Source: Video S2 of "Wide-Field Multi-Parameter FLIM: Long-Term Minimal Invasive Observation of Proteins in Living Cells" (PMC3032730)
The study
The authors build a wide-field lifetime microscope with a position-sensitive photon-counting detector and low-intensity pulsed lasers, and test it on living HeLa cells and on cultured rat hippocampal neurons.

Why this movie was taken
It is a test of long, uninterrupted imaging of small organelles. A neuron from embryonic rat hippocampus expresses tagRFP-mito, a red fluorescent protein marking mitochondria, and is lit continuously by alternating 473 and 532 nm pulses (100x objective). The display is greyscale, apparently tagRFP intensity. Left: the cell image, with a clock and two processes outlined in green and red. Right: two kymograms (apparently position along the process vertically, time horizontally), framed in green (top) and red (bottom) to match the outlines. The complete kymograms are visible from the first frame; a vertical coloured line appears to mark the current time. The clock runs from 00:00:00 to 10:12:00, about 1.5 min per distinct frame if evenly spaced. No scale bar; the cell body end is not labelled.

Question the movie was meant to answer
How do labelled mitochondria behave in neuronal processes over many hours, and does their signal change under continuous illumination?

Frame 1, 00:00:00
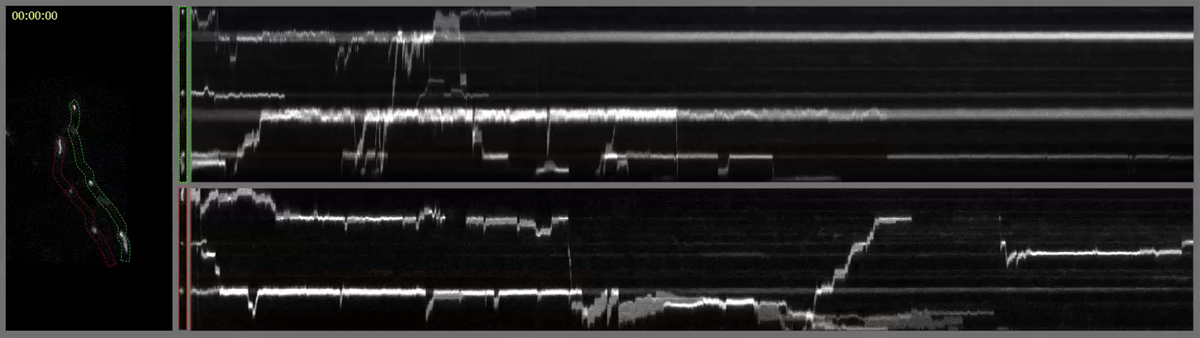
Two processes of a cultured hippocampal neuron carry mitochondria marked by tagRFP-mito, while the cytoplasm and microtubules around them stay dark. Mitochondria supply ATP and buffer calcium far from the cell body. In other neurons, kinesin-1 and dynein, attached through Miro and TRAK adaptors, haul them along microtubules in opposite directions, and anchors such as syntaphilin in axons hold many in place. Fission and fusion set their length.

The recording asks how these organelles divide hours between parking and travel, and whether continuous excitation bleaches the reporter or harms the cell. In the kymograms a parked mitochondrion draws a level line and a moving one a slope or step; both patterns lie ahead, so the population is mixed.

At the start, mitochondria are sparse and separated by long, apparently empty stretches. The first process (upper kymogram) holds compact mitochondria near its upper end and midway, plus a bright elongated one with a compact neighbour near its lower end. The second has an elongated mitochondrion at its upper end and two dimmer, compact ones farther along. Such short, scattered organelles would suit axons, but identity is unproven, and without a marked cell body, travel cannot yet be called anterograde or retrograde.

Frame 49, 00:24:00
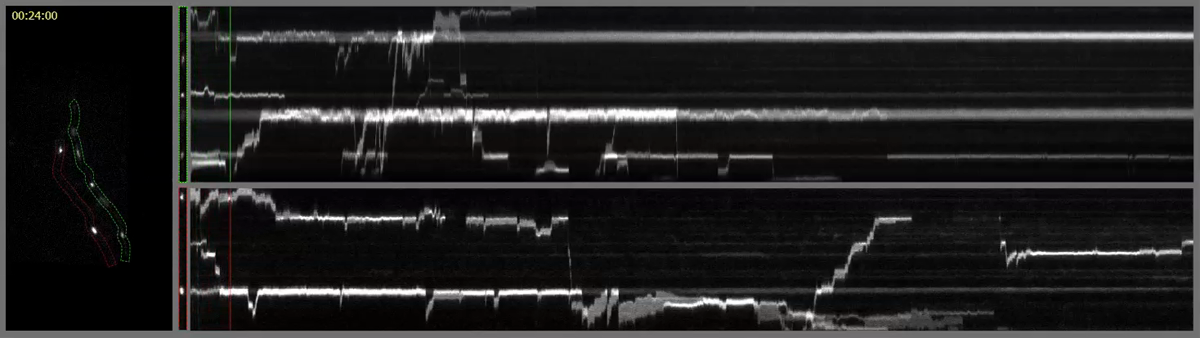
Short runs and long pauses now rearrange the mitochondria while some stay put, as expected if motors engage only intermittently against anchors. In the second process, the upper mitochondrion is drawn into a long strand at 6:00, then shortens, and by 7:30 another body sits beside the middle one. The upper signal falls by about as much as the middle region gains, so the newcomer very probably came from it, either by fission or by separation of two overlapping mitochondria. By 10:30 a single brighter body sits there, which steps toward the lower end and reaches the parked mitochondrion by 18:00. The brighter spot left could be fusion or simply close overlap, since intensity cannot show mixing of their matrices. The shortened upper mitochondrion drifts back up and looks compact by 24:00.

In the first process, the uppermost mitochondrion reverses, then travels down to a dim stationary signal and pauses there for several minutes, suggesting opposing motors alternate on it. The bright lower mitochondrion slips out at the lower end near 21:00, leaving its dimmer neighbour, so this loss is departure rather than bleaching. The midway mitochondrion stays parked and bright.

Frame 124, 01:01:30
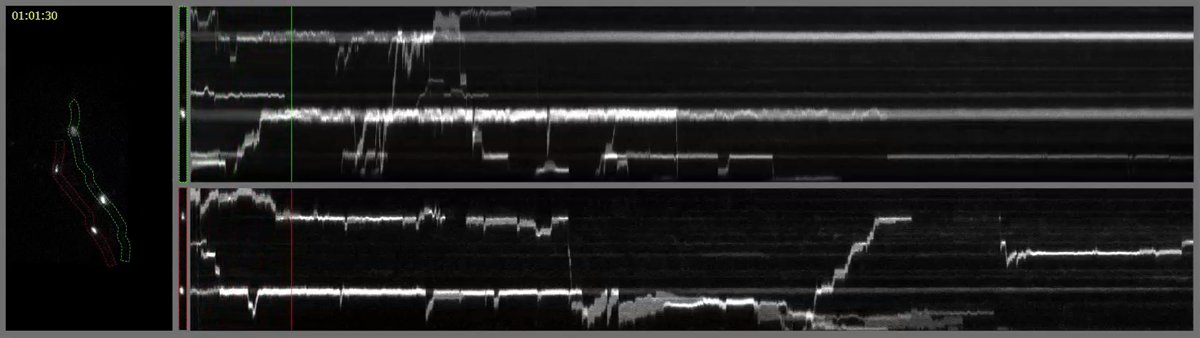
Long-haul movement now ends in parking, with most travel done in short bursts. In the first process, a mitochondrion enters from the lower end by about 30:00, perhaps the one that left earlier. It reaches the dim neighbour, whose track stops there, then continues upward as one elongated body. Fusion or joint transport would fit. It climbs in steps, makes a faster run by 43:30 to a site with faint signal, and settles, probably captured by an anchor. The uppermost mitochondrion has returned to its faint stationary site.

In the second process, the lower mitochondrion slides down around 36:00 and is back at the same spot by 43:30, as if that site retains it. The elongated upper one drifts up, then down, and by 55:30 sits compact at a new stop.

The long-parked midway mitochondrion disappears between 55:30 and 1:01:30 without a visible path. Rapid departure is likeliest; its neighbours stay bright, so general bleaching is not the cause.

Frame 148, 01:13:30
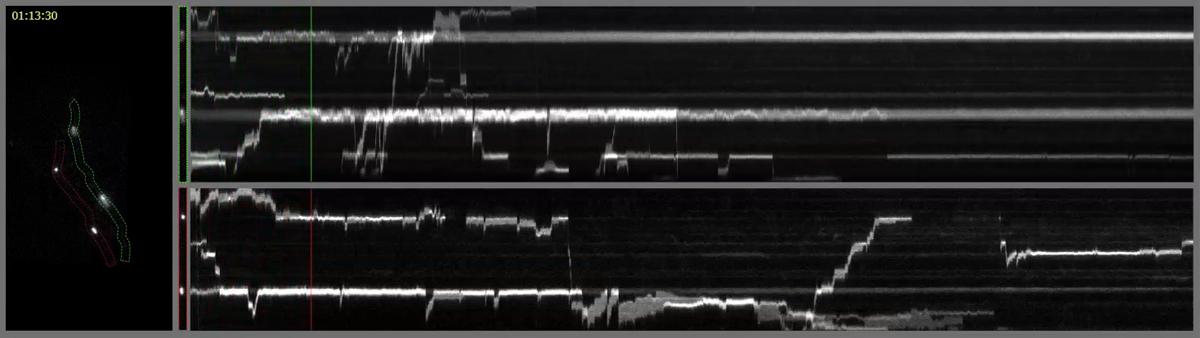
The mitochondrion captured in the first process is parked but not still. It changes from one compact bright body to a longer, two-lobed signal by 1:06:00. The lobes then shift and change brightness, and by 1:13:30 the signal is spread out and dimmer, while the kymogram track widens into a jittery band around the same position. A plausible reading is that an anchor holds part of the organelle while motors or microtubule movements tug the rest. Two closely apposed mitochondria jostling, perhaps the pair that travelled up together, would look the same. No lobe leaves, so fission is not established. Sharp, bright mitochondria in the second process argue against general defocus or bleaching as the cause of the dimming.

Elsewhere, parking dominates. Both mitochondria of the second process hold their positions, and the uppermost one in the first keeps to its faint site. The vacated midway site gains no new mitochondrion, so its former occupant has not returned.

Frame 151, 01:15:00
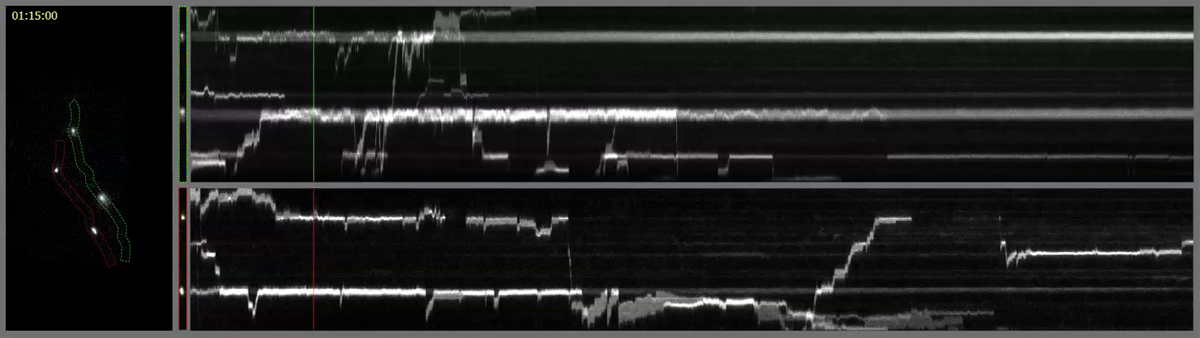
The captured mitochondrion in the first process stays at its anchor site and has regained a compact bright core, with a fainter tail toward the lower end. The dimming at 1:13:30 was therefore reversible within one frame, which argues against bleaching or loss of the matrix reporter. The organelle, or a closely apposed pair, probably keeps shifting and tilting around a fixed hold, spreading or concentrating its signal. A change this size is within its usual jitter, so it is not evidence of fission or fusion.

Some of the diffuse signal may not belong to the newcomer. The kymogram shows a broad, faint band at this site before its arrival, perhaps a resident mitochondrion slightly out of focus, and that could supply part of the tail.

The uppermost mitochondrion and both in the second process show no clear displacement, so parking remains the dominant state.

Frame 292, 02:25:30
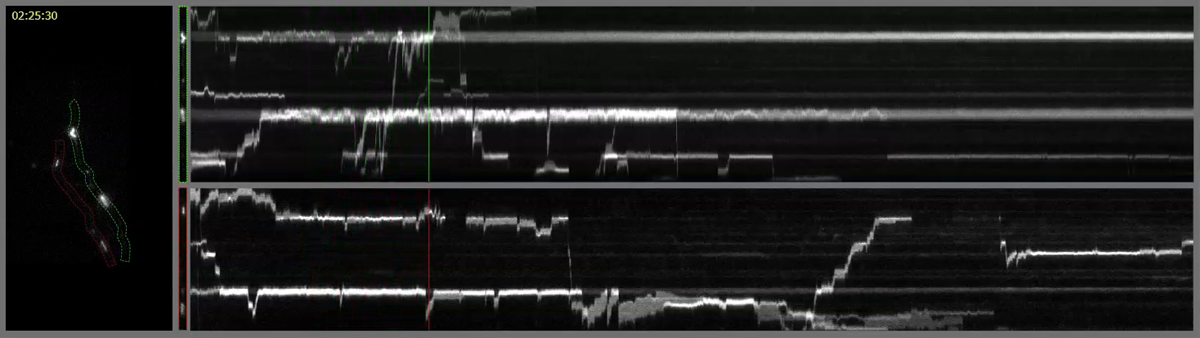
Traffic returns to the first process, and the mitochondria reuse the same stopping places. From about 1:28 the uppermost mitochondrion makes two downward excursions and is back at its site by 1:39. Another enters from the lower end near 1:32 and pauses where the dim neighbour once sat. At about 1:40 the captured mitochondrion breaks its hold of nearly an hour and runs down to that stop, leaving only dim, stationary signal behind. An elongated body then climbs back and fills the capture site by 1:46:30; it could be the same organelle, the visitor, or both overlapped. Further shuttling ends near 2:00 with the capture site brighter than before. At 2:03 a mitochondrion leaves it upward, the site dims again, and the traveller reaches the uppermost site in about 3 min. Repeated downward excursions and returns follow, and by 2:25:30 that site holds a much brighter, compact signal, so the traveller has probably joined the uppermost mitochondrion, by overlap or fusion. Such reversals suggest alternating kinesin and dynein, with local anchoring defining the stops.

In the second process, both mitochondria hold for most of the interval, apart from brief dips. Near 2:24 the lower one slips toward the lower end while the upper shifts up. Both look dimmer and stretched, probably from motion.

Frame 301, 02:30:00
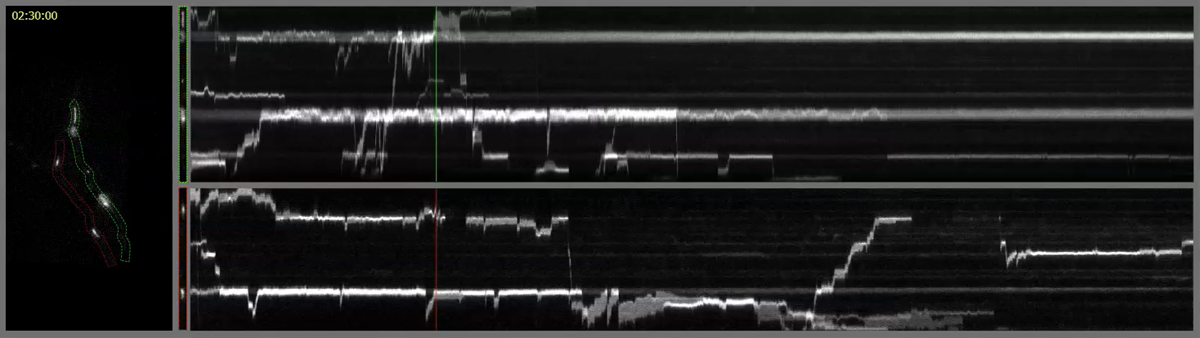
The first process shows that the bright signal at the uppermost site was at least two mitochondria, now partly separated. The signal is compact at 2:27, but by 2:28:30 a thin extension reaches toward the upper end. By 2:30 an elongated mitochondrion lies just beyond the site, leaving a dim, rounded signal like the original resident. This favours close overlap over lasting fusion, although brief fusion followed by fission would look the same. Motors probably pulled one end of a bent or tilted organelle, straightening it along the microtubules while the resident stayed anchored.

The captured mitochondrion keeps its place. A small, dim one is parked slightly above the vacated midway site; its kymogram track climbs from near the captured mitochondrion, so it may have come from there.

In the second process, the lower mitochondrion reverses and climbs almost to its old stop, again suggesting local retention. The upper one becomes compact, then stretches slightly again without travelling far, so its earlier dimming was not bleaching.

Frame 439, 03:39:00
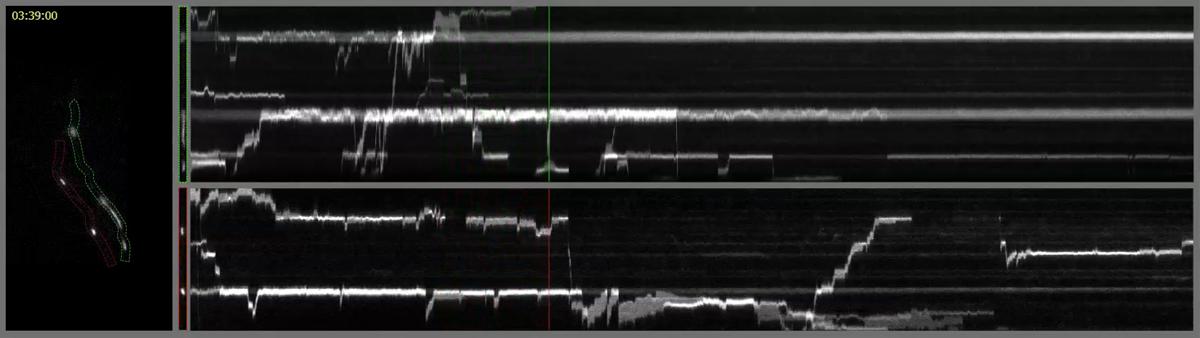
The first process now sends a mitochondrion from its upper part down to the captured one, probably by renewed net motor pull in that direction. Near 2:45 the elongated body beyond the uppermost site gives way to a small signal at the upper end, while an elongated body appears just above the vacated midway site. Fission would explain this, but so would separation of two overlapping mitochondria. The upper piece slips out at the upper end by about 3:31. The lower body reaches the captured mitochondrion by 2:49. Near 2:52 that site briefly keeps only its stationary signal while a long body extends below it, then refills, so the two could have swapped. One then rests at the old neighbour's stop until 3:14 and leaves downward.

At 3:39 the captured mitochondrion is drawn into a long, thin strand toward a newcomer near the lower end, and its site again falls to the stationary level. Pull on one end against a yielding hold would explain this; a gap to the newcomer remains, so contact is not shown.

In the second process, the upper mitochondrion turns into a faint side branch at the bend at 2:36, is compact there by 2:45 and is back by 2:49:30, later stepping down. The lower one regains its old stop, supporting local retention.

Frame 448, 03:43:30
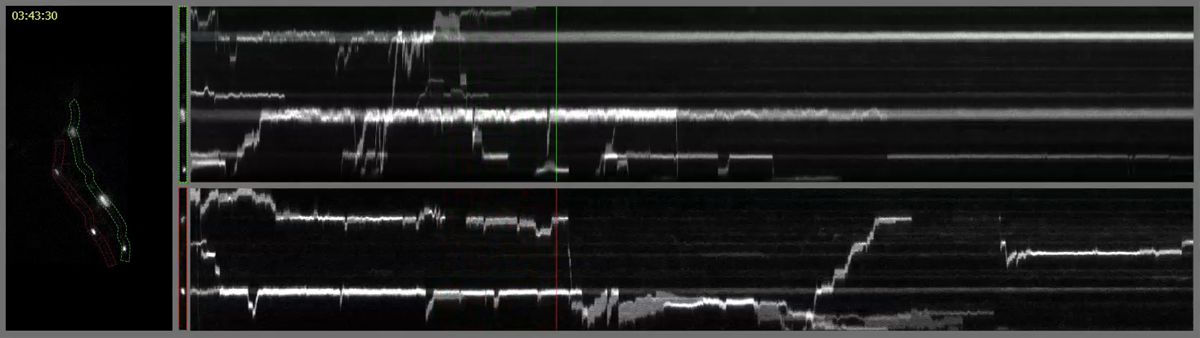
The first process resolves the stretched strand quickly: by 3:40:30 its signal has gathered into a compact, bright body at the capture site, which persists through 3:43:30. The hold there has evidently survived or re-formed. The site regains the brightness it had before the excursion, so the captured mitochondrion itself was probably drawn out and then recoiled, or motors pulled its free end back. An additional mitochondrion joining should have left the site brighter. The newcomer stays behind, so any contact between the two has ended or never existed. It parks near the lower end, becoming more compact and sharper by 3:43:30.

In the second process, the upper mitochondrion climbs back to its previous stop by 3:42, looking dim and hooked at the bend in the process, probably as it turns to follow the curved microtubules at the mouth of the side branch. This return again points to a preferred stopping site. The lower one stays parked and bright, so the upper one's dimming is not bleaching.

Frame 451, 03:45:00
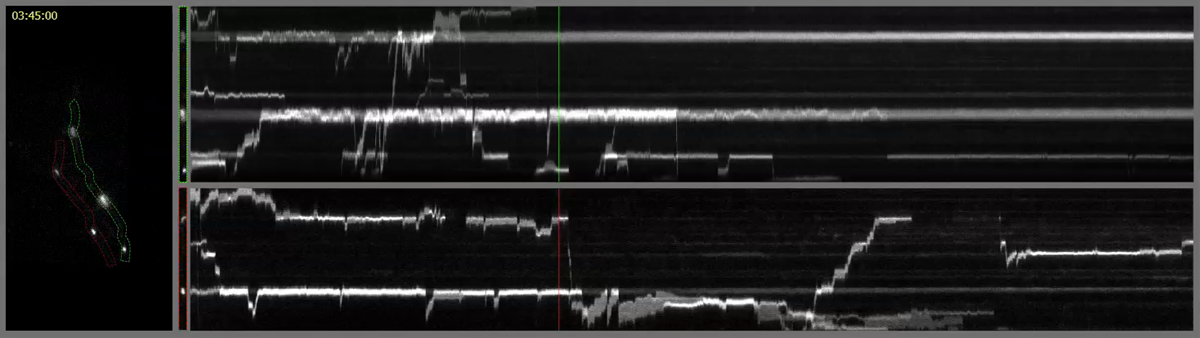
Both processes are parked, so motors produce no clear net displacement over this 1.5 min. The captured mitochondrion stays compact and bright at its site and the newcomer below it holds its stop. In the second process, the upper mitochondrion remains at the stop it regained, still dim, and the lower one has not moved.

This calm fits a brief, reversible stretch rather than a lasting exchange of mitochondria. In the kymogram, the newcomer's track had already broadened upward a couple of minutes before the strand appeared, and it falls back a few minutes afterwards. Transient contact could explain that timing, but so could independent motor pulling on each; in fly axons, for comparison, stationary and moving mitochondria fuse and divide regularly (PMC4705540).

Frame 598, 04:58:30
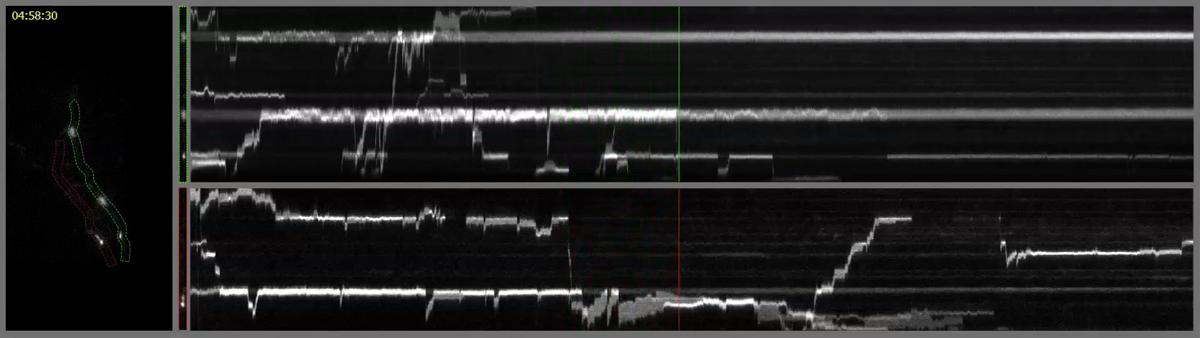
The first process now shows that its capture-site signal included a mobile, bright mitochondrion and a remaining body. Near 4:57 a steep track runs from the site to the lower end, and the site is abruptly dimmer by 4:58:30. Rapid departure explains that better than bleaching, because the lower parked mitochondrion does not fade. The remaining signal is about a third brighter than when the site was briefly vacated near 3:38, so a smaller mitochondrion, or a fragment left by fission just before departure, probably remains with the stationary signal. Earlier, the newcomer left near 3:51. From about 4:08 others entered at the lower end and reused the old neighbour's stop; one track ran up toward the capture site, another went back down, and a dimmer mitochondrion stayed parked.

In the second process, the upper mitochondrion leaves its stop near 3:51 and runs to the lower one within minutes. The lower one then loses its long hold near 3:59, perhaps through contact or shared motor pull. Their signals shift downward, twice briefly regain the old stop and stretch into a long body; by 4:58:30 a bright, compact portion sits just below it. Fusion or overlap would fit.

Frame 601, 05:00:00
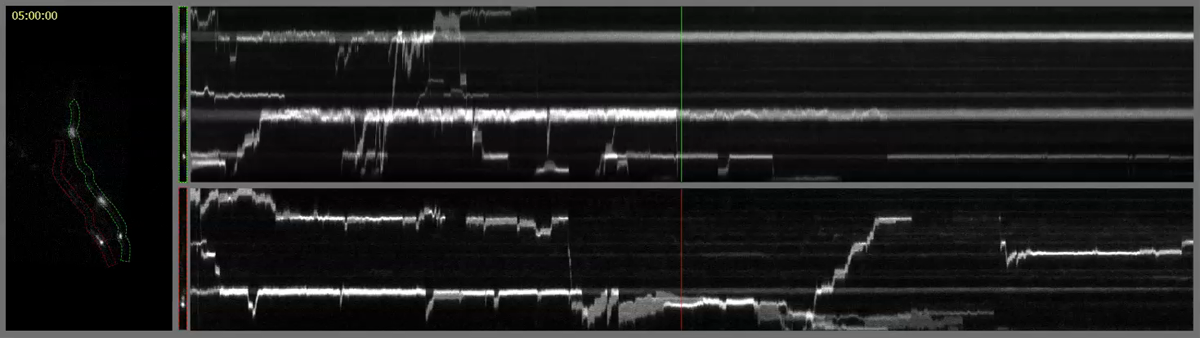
Both processes have gone quiet, and the capture site in the first stays dim for a second frame. The bright mitochondrion has therefore really left; this was not momentary defocus. Its steep kymogram track runs past the parked lower mitochondrion to the end of the outlined segment within a minute or two, so it probably ran straight through under sustained motor pull. The parked one keeps its place, so passing traffic did not dislodge it, although an exchange of the two cannot be excluded.

At the capture site, the kymogram shows a thin, wavering line within the broad dim band after the departure, so the smaller mitochondrion left there is not rigidly held and still jitters, probably under weak or opposed motor pull.

In the second process, the bright, compact mitochondrion holds its new stop, with no sign of bleaching.

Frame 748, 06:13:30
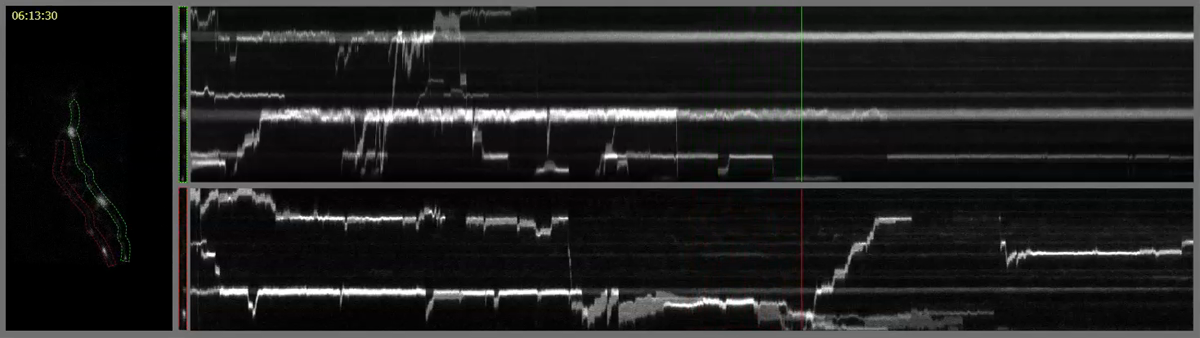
Parking in the first process proves reversible: the lower mitochondrion slips toward the lower end near 5:23, waits about five minutes, then climbs back to the same stop. That precise return supports a local docking site rather than a permanently fixed organelle. It holds until about 5:56, then runs rapidly to the lower end and leaves the stop empty, as expected if motor pull overcomes the hold. The faint signal now at the segment's edge may be this mitochondrion paused partly outside the outline. At the capture site, the thin, jittering mitochondrion keeps wavering inside the dim band throughout, so it is restless but retained.

In the second process, the bright mitochondrion shifts slightly upward near 5:13, then from about 5:45 its signal lengthens downward and dims. By 6:03 two bodies are separate: a compact one, and a fainter one that slips out at the lower end over the next few minutes. The compact one steps down near 6:05 and parks. Fission, or separation of overlapping mitochondria, would fit.

The uppermost stationary signal in the first process has slowly brightened rather than faded, which argues against general bleaching.

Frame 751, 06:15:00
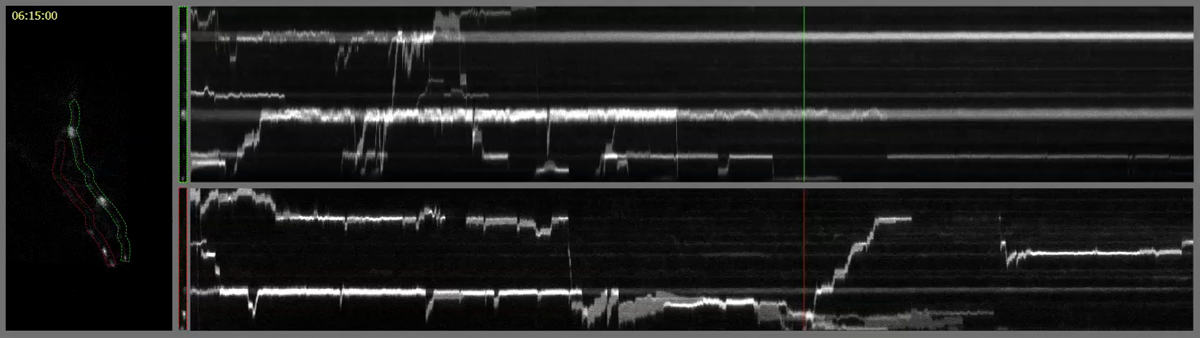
The second process receives a new mitochondrion while the first stays parked. A signal absent at 6:13:30 appears at the second process's lower end by 6:15:00, just below the parked bright mitochondrion, so motors are again carrying an organelle up into this segment. It could be the fainter body that slipped out there minutes earlier, now reversed, or a different one. The bright mitochondrion itself keeps its compact form and its place, so the newcomer has not yet dislodged it.

In the first process, the faint signal at the segment's edge persists. Its kymogram track begins where the steep departure track ends, which supports the idea that the departing mitochondrion stopped there, partly outside the outline. Its old stop has no bright occupant. The capture-site band still wavers, so a small organelle probably continues to jitter there, and the uppermost stationary signal remains steady over this short interval, without obvious bleaching.

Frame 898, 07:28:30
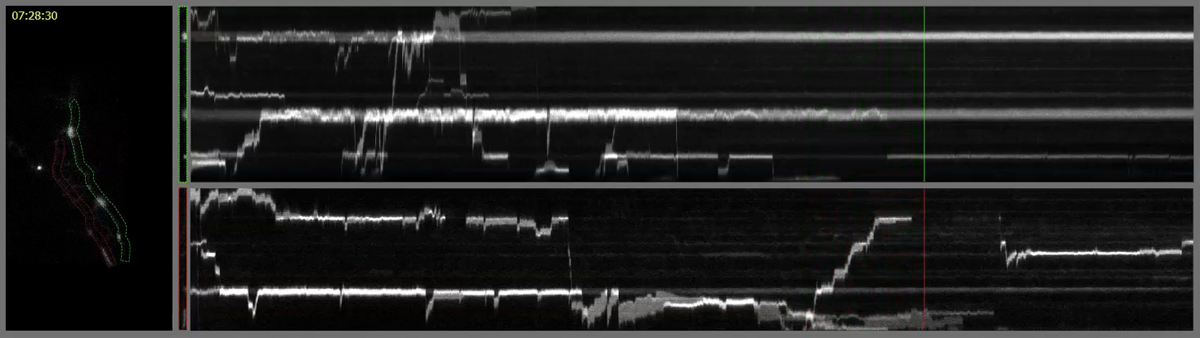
The second process now turns stalled organelles into sustained upward transport. The newcomer reaches the parked bright mitochondrion by about 6:16:30, and the joint signal lengthens; from 6:20 one bright body runs up to the old lower stop while dimmer ones stay behind. Which of them climbed, and whether they fused and divided or only overlapped, cannot be told. The climber pauses at the old lower stop for about 10 min, twice more on the way, and reaches the upper mitochondrion's former stop by about 7:00. Motors probably engage in bursts, with local holds shared by successive mitochondria. At about 7:21 it turns into the side branch at the bend, stretched at 7:22:30, and is compact there from 7:24 to 7:28:30.

In the first process, the jitter at the capture site stops abruptly near 7:06, just as a mitochondrion appears at the vacated lower stop. The small one probably ran there rapidly between samples. The smooth, dim band left behind confirms two components at the capture site: a mobile mitochondrion and stationary, perhaps defocused, signal. The edge signal is gone by about 6:38, probably by departure. The uppermost stationary signal shows no bleaching; it is slowly brightening.

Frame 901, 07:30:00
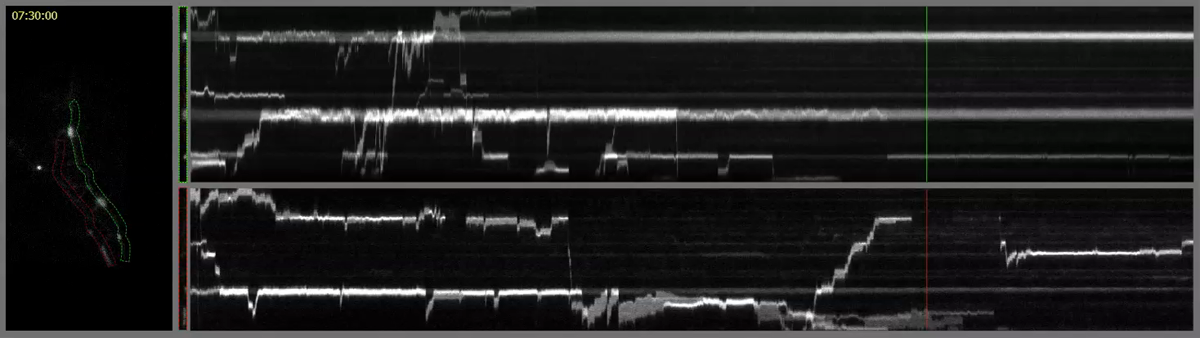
Both processes are parked again, with no clear mitochondrial displacement over this 1.5 min. The bright mitochondrion in the side branch of the second process keeps its position and compact shape, so it has been held after leaving the main process rather than caught in transit. Its path was followed out through the bend, so it is the one that climbed.

Inside the second process, dim mitochondria linger near the lower end. A faint level line in the kymogram also persists at the old lower stop after the bright occupant left. Stationary signal, perhaps a defocused resident or a fine branch joining there, may therefore have underlain that stop too, as at the capture site.

In the first process, the uppermost resident, the dim capture-site signal and the newcomer at the lower stop all hold steady, with no sign of renewed motor pull or abrupt bleaching.

